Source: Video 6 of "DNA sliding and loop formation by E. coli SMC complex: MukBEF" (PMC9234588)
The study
The author uses single-molecule TIRF microscopy with purified proteins, no cells, to study how MukB, its partners MukE and MukF, and ATP act on DNA. In one assay, 48.5 kbp lambda DNA is tethered by both ends to a PEG-coated glass surface in a flow cell and stained with Sytox orange; MukB can carry a Cy5 label.

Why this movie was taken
The text cites Video 6 for MukB added to DNA with ATP-Mg2+, without MukE and MukF. The frames carry no condition label, so the exact protein, its concentration and whether ATP is present are unsure. One greyscale channel is shown, probably Sytox orange-stained DNA rather than Cy5-MukB. TIRF lights only a thin layer at the glass, so DNA further from the surface looks dimmer. Single panel, 121 frames, about 2 s apart, clock from 0 to 238.5 s. Scale bar 5 µm.

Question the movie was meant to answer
How do the shape, position and brightness of the surface-tethered DNA molecules behave over time under this protein condition?

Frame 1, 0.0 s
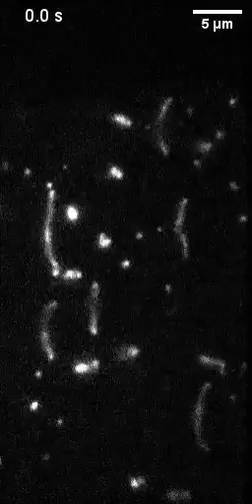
This is a cell-free assay of chromosome organisation: single lambda DNA molecules, each pinned by both ends to passivated glass, are exposed to an SMC protein. MukB is a homodimer whose long coiled-coil arms join at a hinge and end in ATPase heads; in *E. coli* it works with the kleisin MukF and with MukE to fold the chromosome. In other work MukB alone condensed nicked circular plasmids without ATP, but in the same gel assay it did not give a comparable condensed form with linear DNA (PMC8934648). If this is the MukB plus ATP condition, the test is whether MukB without its partners can bridge or gather slack DNA, which should shorten its free path, straighten it or concentrate it into a cluster.

At the start, six DNAs are extended but slack. The longest spans about 7.6 µm, with a separate round body just beyond each end, and the others span 5 to 7 µm, well below the roughly 16 µm contour of lambda DNA, so thermal motion can bend them. All six bow to the same side, by up to about 1 µm, so a shared sideways drag, probably flow, is acting on them. The tether in the close-up is brighter at its ends than in its middle, as expected if the middle floats out of the TIRF layer, although bound protein could also gather DNA there. Short, bright bodies are probably DNAs with closely spaced anchors or a single attachment, but already compacted molecules cannot be excluded from one frame.

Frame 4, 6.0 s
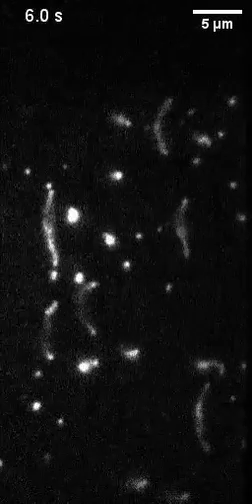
The tethered DNAs are still flexible and unfolded, and none is stably shortened. Their ends stay put while the slack between them moves, as expected for a polymer driven by thermal motion. One roughly 5 µm tether goes from nearly straight to bowed within 2 s and stays bowed to 6.0 s. All six tethers keep bowing to the same side, by about 0.7 µm on average, so a steady drag, probably flow, sets the mean shape and thermal motion the fluctuations around it.

Brightness along single DNAs also rearranges within 2 s. The bowed tether loses its bright ends, then its middle fades until about half its signal is gone, while its neighbour becomes nearly even before its middle dims too. This favours slack moving in and out of the TIRF layer over stable protein clusters at the ends.

Several short bodies alternately stretch and round up, so at least these are loose, mobile DNAs rather than rigidly compacted ones. MukB could still be bound, since binding without lasting bridges might leave this motion largely unchanged.

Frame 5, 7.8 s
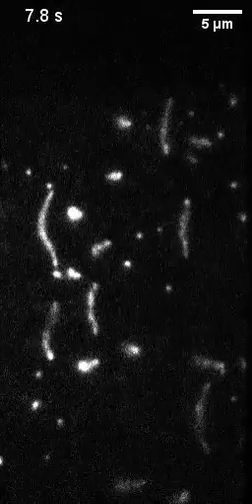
The tethered DNAs keep exchanging shapes reversibly, with no sign yet of a lasting bridge or condensed segment. The roughly 5 µm tether has lost more than half of its bow between the same anchors, and its faint middle is bright again, as expected if the slack returned to the TIRF layer. MukB pulling in slack could also straighten DNA, but one such swing is within the fluctuation already seen, so only persistent straightening would support that.

Meanwhile the longest tether bows further, to about 1 µm. Such opposite changes in nearby molecules suggest that the swings from frame to frame are independent thermal motion. Yet all six DNAs still bow to the same side, so the shared drag continues underneath. Lambda DNA generally relaxes within about a second or less, so successive frames may catch largely new conformations.

A compact body near these tethers has opened into a rod about 2 µm long, so this molecule at least was not locked in a condensed state. Transient MukB binding remains possible.

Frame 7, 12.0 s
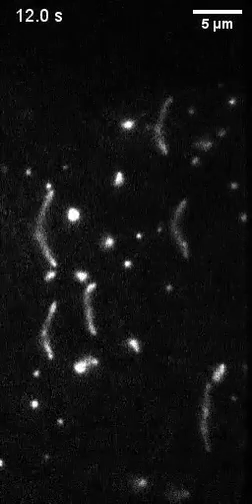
The DNA is still exploring its slack reversibly, and nothing yet looks like a lasting MukB bridge. The roughly 5 µm tether, which had lost part of its bow, stays bowed at 9.9 s and bows a little further by 12.0 s, so that straightening was not a fixed shortening. The longest tether straightens slightly and then bows again by 12.0 s with a dimmer signal, probably as its slack leaves the TIRF layer. The lower-left tether swings to straight at 9.9 s and back to a sharp bend by 12.0 s. Bows otherwise keep to one side, so a steady flow probably biases these independent thermal swings.

The 2 µm rod has drawn back into a round body, and a dim, extended DNA beside the lower-right tether has become short and bright. MukB could be gathering these molecules, but loosely attached DNA coils up spontaneously too. Only compaction that lasts over many frames would point to the protein.

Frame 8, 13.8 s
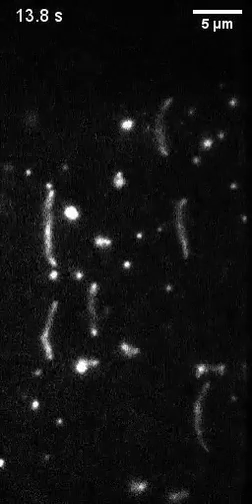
The DNA remains reversibly flexible, and the most suggestive compaction so far has undone itself. The short, bright molecule beside the lower-right tether has reopened within 1.8 s into a dumbbell nearly 3 µm long, so its shortening at 12.0 s was not a lasting MukB-held state. Elsewhere a diffuse coil near the upper-right tether has contracted into a bright spot, so loose DNAs are changing in both directions, as thermal coiling predicts.

The longest tether has straightened and brightened while the lower-right one bows more, again arguing against a shared flow change as the main cause. The roughly 5 µm tether has regained bright ends and a faint middle, probably because its slack has left the TIRF layer.

The lower-left tether keeps a sharp bend at nearly the same place in both frames. A brief surface contact or bound protein could hold it, but two frames cannot separate these from chance.

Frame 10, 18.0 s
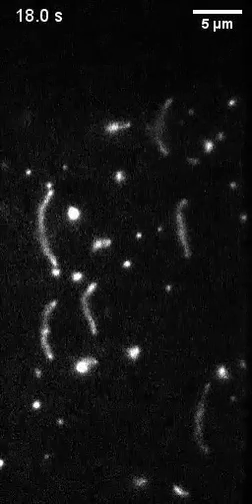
The DNAs still bend and coil reversibly, and local features that might mark a MukB bridge mostly dissolve within one or two frames. The lower-left tether held its sharp bend through 15.9 s but relaxed into a smooth arc by 18.0 s, so nothing fixed that bend permanently. A small bright spot remains near the same place. It could be a short-lived protein-held cluster, but a similar spot on the lower-right tether at 15.9 s is gone by 18.0 s, and a kink in the right-hand tether also straightens within 2 s.

The roughly 5 µm tether regains an evenly bright but bowed middle, as expected if slack returns to the TIRF layer. The longest tether bows again.

The dumbbell that had reopened draws back in stages to a bright spot at one end, perhaps its firmer anchor, while a compact body near the upper-right tether opens into a rod. These opposite changes fit spontaneous coiling better than progressive condensation, though transient MukB binding cannot be excluded.

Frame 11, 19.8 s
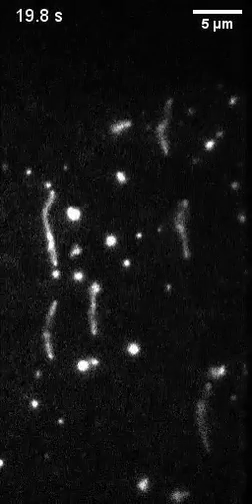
The tethered DNAs are still redistributing their slack rather than shortening steadily. The longest tether straightens between unmoved ends and gains a bright stretch in its lower half. The roughly 5 µm tether also straightens, with extra signal at its upper end. Slack folding or returning to the TIRF layer would explain both, but these are also where MukB-gathered DNA could show, so persistence is the test.

The lower-left tether still bends near its earlier bright spot, now fainter. Its return to this place after the smooth arc weakly favours a local contact or bound protein, though nothing is locked. The right-hand tether stays bent.

Among the loose DNAs, a rod contracts into a bright spot near one of its ends as a dim body appears about 3.5 µm away. The body is more than half as bright as the contracted DNA, which itself loses hardly any signal, so it is probably a second molecule drifting through the TIRF layer rather than a piece of the first. The drawn-back dumbbell beside the lower-right tether stretches again, so that compaction also reversed.

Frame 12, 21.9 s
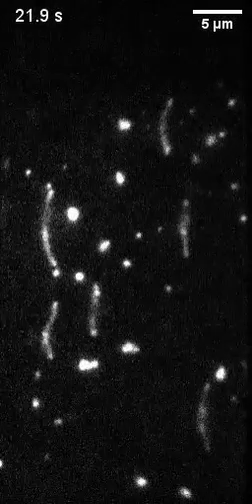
The tethered DNAs keep reshuffling slack without net shortening, and two candidate gathering sites did not persist. The longest tether loses the bright stretch in its lower half as it bows slightly more, while the roughly 5 µm tether loses most of the extra signal at its upper end and returns to bright ends with a faint middle. The right-hand tether straightens, with a central spot that could be a slack coil or protein-held DNA.

The lower-left tether is the exception. Its spot brightens again at the same bend, so this feature has now lasted about 4 s. That modestly strengthens the case for a surface contact or bound protein, without separating them.

The dim body that appeared at 19.8 s is gone, and the bright spot about 3.5 µm away has elongated without gaining signal. That fits a separate molecule crossing the TIRF layer better than two parts of one DNA drawing back together. Other loose DNAs both contract and open, as thermal coiling predicts.

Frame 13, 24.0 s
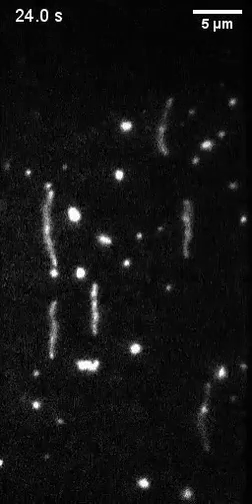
The DNAs keep exchanging slack, and the best candidate for a held site has now let go. The lower-left tether loses both its bend and the bright spot there and lies almost straight between the same ends. If a surface contact or bound protein caused that roughly 4 s feature, it was short-lived; chance recurrence of a slack coil is now at least as plausible.

The roughly 5 µm tether brightens along its whole faint middle without its ends moving closer, as expected if slack settled back into the TIRF layer rather than gathering at one point. The longest and upper-right tethers stay bowed, but averaged over all six DNAs the bow has fallen from about 0.75 µm in the first 20 s to about 0.4 µm. Either the shared drag is easing or the strands have less free slack; the average alone cannot tell these apart. The right-hand tether's central spot has spread out, while new spots appear on the upper-right and lower-right tethers. These could be slack coils or brief MukB clusters, and only persistence would favour protein.

Among loose DNAs, one elongated body rounds up while another turns and stays extended.

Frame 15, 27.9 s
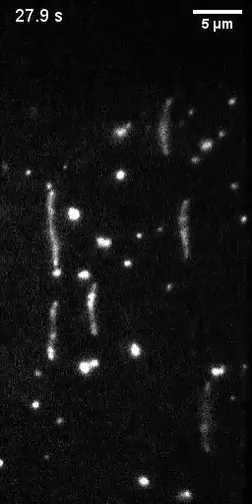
The DNA is still shifting slack within fixed spans, and the spots most suggestive of MukB clusters on the upper-right and lower-right tethers at 24.0 s are gone by 25.8 s. Four tethers, including the longest, bow to the same side at 25.8 s and are straighter at 27.9 s, while the right-hand tether does the reverse. This partial synchrony may mean that flow varied, but chance could also produce it.

Two new gatherings appear. The roughly 5 µm tether forms a spot in its upper third that becomes a brighter stretch about 1 µm long, while the lower-left tether, after briefly bowing again, concentrates signal at its lower end as its middle dims. Slack sliding into a local coil, or MukB bridging it, would fit both; neither has yet outlasted earlier candidates.

Single loose DNAs still open and close: the compact body near the upper-right tether fades and spreads, then reappears elongated. As a group, however, they are becoming smaller. Their mean radius of gyration has fallen from about 0.64 µm in the first 10 s to about 0.52 µm, and they have swung back from the side toward which the tethers bow. Both changes fit easing drag, condensation by MukB, or the two together.

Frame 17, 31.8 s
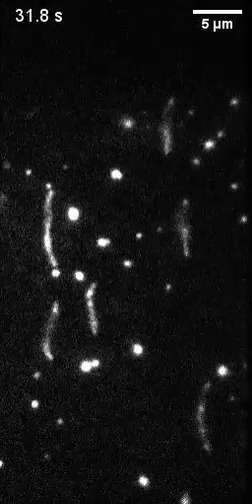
The DNAs still redistribute slack between unmoved ends, but the gathering on the roughly 5 µm tether has lasted longer than earlier candidates. Its bright stretch resolves into two spots about 1 µm apart by 30.0 s, and both remain at 31.8 s, so this third of the molecule has held extra signal for about 6 s. Slack coils should reshuffle faster than this, so a MukB bridge or brief surface sticking gains modest support. The changing form and unchanged span argue against steady compaction.

The lower-left tether keeps its lower part bright, but the compact end spreads out and then bends sharply as the tether bows. The longest tether forms a spot in its lower half that broadens into a bright stretch as it bows.

A loose body appears beside the lower-left tether only at 30.0 s, probably drifting DNA crossing the TIRF layer. The two-lobed molecule above the lower-right tether rounds up, while the bright rod's lobes merge and separate again, so that contraction was reversible.

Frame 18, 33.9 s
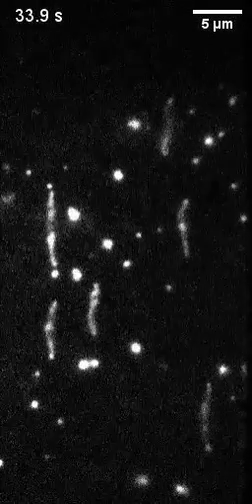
The DNAs keep moving slack within unchanged spans, and the longest-lived gathering so far is changing form without dispersing. On the roughly 5 µm tether, the two spots blur into a gently wavy strand, but its upper part still holds about half of the DNA signal. If MukB bridges or surface sticking hold this DNA, the individual contacts are loosening faster than the gathering as a whole; slowly relaxing slack is also possible.

The longest tether straightens, yet its lower half keeps extra signal, now drawn into a shorter bright segment near the same place. Having lasted about 4 s through a bow and a straightening, this becomes the next candidate for locally held DNA. The lower-left tether does the opposite: its bright lower part thins as a spot forms at a mid-length bend, suggesting that slack moved along the molecule or re-entered the TIRF layer.

The lower-right tether also straightens, but dimly and without shortening. Among loose DNAs, one elongated body rounds up while its neighbour beside the longest tether elongates. Such reversals continue, but as a group the loose DNAs have become clearly more compact, with a mean radius near 0.5 µm, and the largest excursions are gone.

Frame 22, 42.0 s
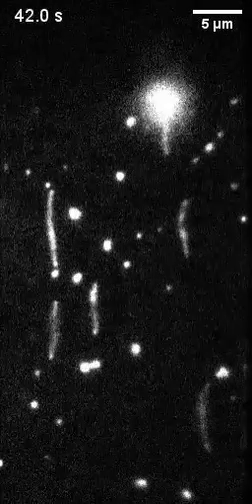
A very bright body arrives at the upper end of the upper-right tether between 39.9 and 42.0 s, and it is unlikely to be that DNA condensing. It far outshines any whole lambda molecule here, while the lower part of the tether still runs to its unmoved anchor. It is probably a large stained DNA or DNA-protein aggregate that drifted in, though its composition is unknown and its glow exaggerates its size. The visible strand is straighter than at 39.9 s; a pull from the body is possible, but earlier swings were similar.

The roughly 5 µm tether shows strong signal in its upper third again by 36.0 s and keeps it through 42.0 s. Enrichment there has now lasted, with changes of form, for about 14 s, strengthening the case for a sticky site or weakly held MukB-DNA cluster. The longest tether's lower-half candidate is still distinct at 39.9 s and then spreads into a more even strand. Other tethers still bow and straighten without shortening, but their common bow keeps shrinking, now averaging about 0.3 µm.

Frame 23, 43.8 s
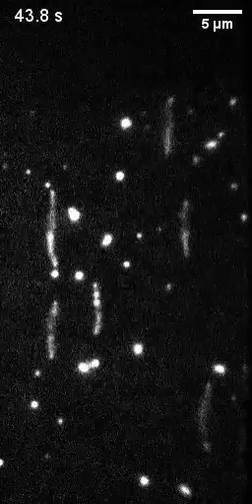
The very bright body has left the upper-right tether within 1.8 s, and the DNA is intact beneath it, running its usual span of nearly 6 µm as a dim, slightly wavy strand with more signal in its lower half. The body therefore was a passing aggregate and not this molecule condensing. It took no visible DNA with it and left no bright cluster, so any contact was brief or absent, and a lasting pull on the tether now looks unlikely.

On the roughly 5 µm tether, the enriched upper third breaks into a row of about three spots while the ends stay put. Extra DNA has recurred there for about 16 s, but its changing form suggests several weak MukB or surface contacts, or loose slack, more than one tight bridge.

The longest tether regains a bright stretch in its lower half, near its earlier candidate site, so that site may also recur. The right-hand tether straightens without shortening, and the lower-right one remains dim and bowed.

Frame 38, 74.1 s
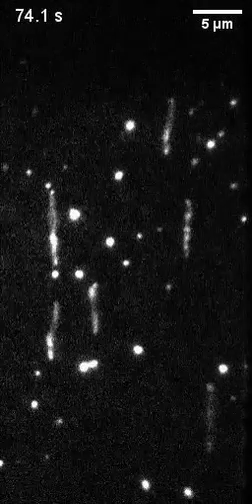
The DNA is shifting from freely exchanging slack toward holding it in local clusters. Five of the six tethers now carry extra DNA at recurring places. The roughly 5 µm tether keeps its enriched upper third, which moves about 0.7 µm closer to its upper anchor between 64 and 72 s. The longest tether's lower-half site blurs at 48.0 and 64.2 s but returns as a sharper spot, brightest at 74.1 s. The lower-left and upper-right tethers both concentrate DNA in their lower parts, and the right-hand tether becomes beaded, with a spot in its upper third from about 56 s and two more below it by about 72 s.

The common bow fades to nearly zero by about 60 s while the anchors stay put, and the random side-to-side swings also shrink. Falling flow could remove the common bow but would not quiet the swings, so taken-up slack is needed as well. Most loose DNAs that stretched and rounded earlier now stay nearly round, though one pair remains two-lobed.

MukB bridging distant segments probably explains the clusters best, with the blurring suggesting weak, dynamic contacts; surface sticking remains possible. The dim lower-right tether lags: it gathers DNA at mid-length around 62 to 70 s, but this has evened out again by 74.1 s.

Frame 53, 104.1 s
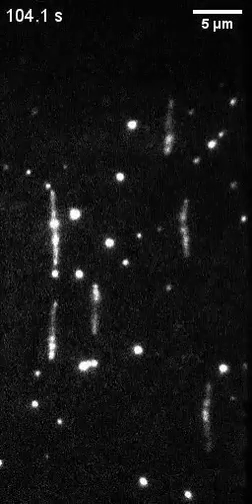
The DNA now holds its slack in clusters that last tens of seconds. Extra DNA stays in the upper third of the roughly 5 µm tether, in the lower parts of the lower-left and upper-right tethers and, usually as three beads, on the right-hand tether. The dim lower-right tether regains its mid-length cluster, faint at 87.9 s and clear from 93.9 to 104.1 s.

The longest tether gains DNA from outside. At 96.0 s a bright body, nearly as bright as a loose DNA here, appears about 3 µm from it and is gone at 97.8 s. At 99.9 s a compact spot of closely similar brightness sits on the tether, about 1.6 µm above the lower-half cluster, and it stays. Neither that cluster nor the rest of the strand loses signal, so the spot is not slack gathered from the tether but most probably a drifting DNA or DNA-protein particle caught by it. MukB bridging two different DNAs could do this, though an already sticky aggregate would too.

Anchors do not move, and most loose DNAs stay round. MukB joining nearby segments into weak clusters probably fits the other sites best: they still split and merge, as when the 5 µm tether's gathering alternates between one and two spots. No cluster grows steadily, so there is no clear sign of processive loop extrusion. Surface sticking remains possible.

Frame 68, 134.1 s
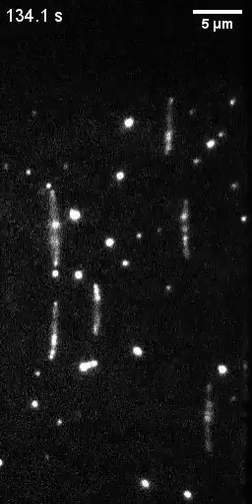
The DNA has reached a plateau: slack stays gathered at the same sites and no tether shortens, but DNA within and between clusters is still mobile. The roughly 5 µm tether keeps its upper cluster throughout, as one patch that resolves into two spots by 120.0 s and draws into a short rod by 134.1 s. The lower-left tether's gathering rearranges: around 120 s it breaks into about three spots, and its main spot then settles about 0.4 µm closer to mid-length, so these contacts can move along the DNA.

The particle caught by the longest tether stays attached, flickering slightly, and swings sideways with the strand. The older lower site spreads into a broad, hazy stretch at 134.1 s without losing signal, probably because the slack fluctuates sideways during the exposure.

The right-hand tether keeps its three beads as it bows at 108.0 s and straightens again, so they have lasted about a minute. The lower-right tether's cluster blurs and returns.

Several weak, reversible MukB bridges per DNA fit this better than one growing loop, although repeated surface sticking could also fix the sites. Most loose DNAs stay round.

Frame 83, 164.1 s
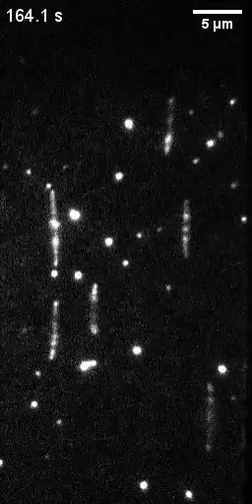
The DNA stays on its plateau: slack remains gathered at established sites between unmoved anchors, but individual contacts still loosen and re-form. The longest tether keeps its captured upper spot throughout. Its hazy lower site narrows by 140.1 s and has a second clear spot at 164.1 s, so the spreading there was brief.

The roughly 5 µm tether also keeps its upper cluster, with a smaller gathering at its lower end. At 164.1 s its middle blurs and dims, probably because the slack between these sites is free to fluctuate or leave the TIRF layer. The right-hand tether's three spots remain recognisable, now for about 90 s and always within about 0.1 µm of the same places along the DNA, which supports lasting local contacts.

The lower-right tether is the exception: its mid-length cluster, still visible at 153.9 s, fades into a nearly even strand by 164.1 s. Weak, reversible MukB bridges would explain both persistence and release. Surface sticking could too, and no steadily growing loop appears.

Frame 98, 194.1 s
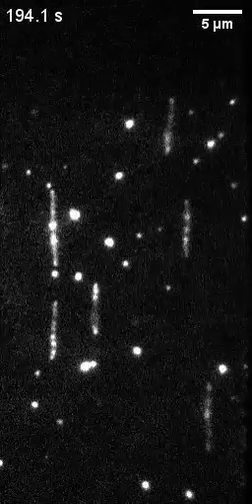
The DNA remains on its plateau, and the movement of its clusters now argues against firm surface sticking. Clusters on several tethers swing sideways with their strands over about 0.3 to 0.7 µm, while the steady body beside the longest tether's lower end moves by only about 0.1 µm. The captured spot on the longest tether stays compact while doing so, so it is held to DNA and not to the glass. The lower-half cluster of the same tether and the right-hand tether's upper bead, which moves outward as that DNA bows at 188.4 s, behave alike. DNA segments held to one another, probably by MukB, become the better explanation for these gatherings.

Contacts remain weak and reversible. The lower-right tether's cluster, lost at 164.1 s, is back by about 170 s, alternately sharpens and blurs, evens out as the tether bows, then sharpens near mid-length by 194.1 s, so that release lasted only a few seconds. The lower-left cluster tightens by 174.0 s and later divides into neighbouring spots. The roughly 5 µm tether keeps its upper cluster while its middle sharpens and blurs again. No anchors move in, and no cluster grows steadily.

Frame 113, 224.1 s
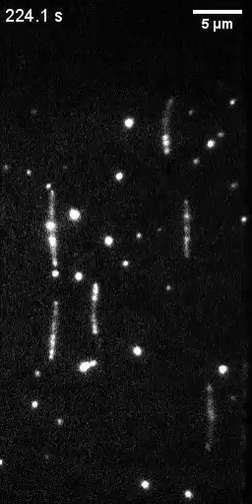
The DNA holds its plateau: clusters stay at their established sites and anchors do not move in, so whatever gathers the slack is neither tightening progressively nor letting go overall. The longest tether keeps swinging to either side, lying one way at 208.2 s and the other at 224.1 s and carrying its captured spot sideways by about 0.5 µm relative to the steady body at its lower end. The spot stays compact and about 1.5 µm from its lower neighbour, which swings too, so both are held to DNA rather than glued to the glass.

Contacts within clusters still rearrange. The upper-right tether's lower cluster blurs at 204.0 s, then resolves into about three spots by 224.1 s, while the lower-left tether's spots merge into a more continuous stretch. The lower-right cluster sharpens and blurs in place. The right-hand tether's beads have now lasted about 150 s.

A hazy body lies against the upper-right tether's lower cluster at about 210 and 212 s, stands clear of the tether as a compact spot at 214.2 s and is gone about 2 s later, leaving the cluster unchanged. It is probably drifting DNA or an aggregate, and this encounter shows that contact with a clustered DNA does not always end in capture.

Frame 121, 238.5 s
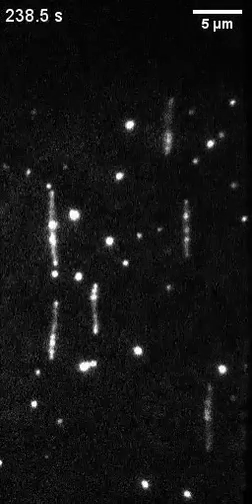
The DNA ends the recording on its plateau: slack stays in clusters at established sites, the anchors do not move in, and no cluster grows into a dominant loop. The longest tether's captured spot keeps swinging back and forth by about 0.45 µm relative to the steady body below it, changing sides between frames 2 s apart, yet it stays compact. That again favours attachment to DNA over attachment to the glass.

Contacts inside clusters keep rearranging. The upper-right tether's three spots blur into one elongated gathering, the lower-left stretch divides into beads, and the roughly 5 µm tether's upper pair blurs and separates again. The right-hand beads have lasted about 165 s.

Overall, freely moving slack became locally clustered within about a minute or slightly more, without end-to-end shortening, which fixed anchors would prevent anyway. Weak, reversible MukB bridges probably explain this best. The movie alone cannot show whether ATP matters, or exclude dye effects or intermittent surface sticking.

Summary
This cell-free assay shows DNA, pinned by both ends, exposed to an SMC protein, probably MukB. Early on (0 to about 25 s), all six tethers bowed to the same side, by about 0.75 µm on average, and loose DNAs were drawn out the same way, so a shared drag, probably flow, acted on top of independent thermal swings. No gathering then lasted more than about 4 s. The common bow faded to nearly zero by about 60 s, and loose DNAs shrank over the first 30 s. From about 28 s, extra DNA stayed in the upper third of the roughly 5 µm tether. By 74 s five tethers held local clusters, including three beads on the right-hand one; the lower-right tether gathered DNA briefly at 62 to 70 s and lastingly from about 90 s. At 96 to 100 s the longest tether most probably caught a drifting DNA or DNA-protein particle, which formed its upper spot and stayed. A plateau then lasted to 238.5 s: clusters blurred, split and re-formed near the same sites, and the lower-right cluster disappeared for a few seconds at 164 s. Weak, reversible MukB bridges that take up slack probably explain the clusters best. None grew steadily like an extruded loop.

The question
The movie answers the descriptive question clearly but the mechanism only partly. The DNAs changed from bowed, fluctuating strands (0.0 and 18.0 s) to straighter, quieter strands with bright local clusters (104.1 s), and this pattern remained at 238.5 s. Tether ends stayed in place, so the spans could not reveal shortening. Easing flow can explain the lost common bow, but not the clusters or the smaller random swings, which halved after about 60 s. Most clusters swung with their strands by 0.3 to 0.7 µm while fixed bodies moved about 0.1 µm, so firm sticking to the glass is unlikely for them. Sytox Orange stays longer on tense DNA (PMC4557362), so dye preference alone should not brighten slack clusters over the stretched DNA between them. Still, the frames do not show MukB itself, confirm ATP or include a protein-free control, and the background rose by about a third in the first 35 s, so solution was probably still exchanging. Dye effects and intermittent surface contacts remain possible contributors.

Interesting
1. Loose DNAs shrank from a mean radius of about 0.64 to 0.5 µm by about 30 s, before clusters were widespread on tethers. Low tension may make bridging easier, but the sideways drag eased over the same time, which would also let them round up. The order is clear, its cause uncertain. Testing tethers of different spans at constant flow, with a protein-free control, would help.

2. Clustering stopped progressing after about 104 s on most tethers. Rising tension in the remaining strand may balance weak bridges, although limited protein could also explain it. Confidence in the plateau is high, in tension moderate to low. Releasing one DNA end, or applying calibrated force, should separate these.

3. The longest tether's upper spot appeared within 2 s, matched in brightness a body seen nearby 4 s earlier, and took no signal from the rest of the strand. It then swung with the tether for 140 s. Another body touched the upper-right tether's cluster at about 210 s and left. MukB may therefore link separate DNAs as well as parts of one, but the particle could be an aggregate. Confidence is high that the DNA came from outside, low for MukB as the link. Imaging Cy5-MukB with a second, differently labelled DNA would test this.

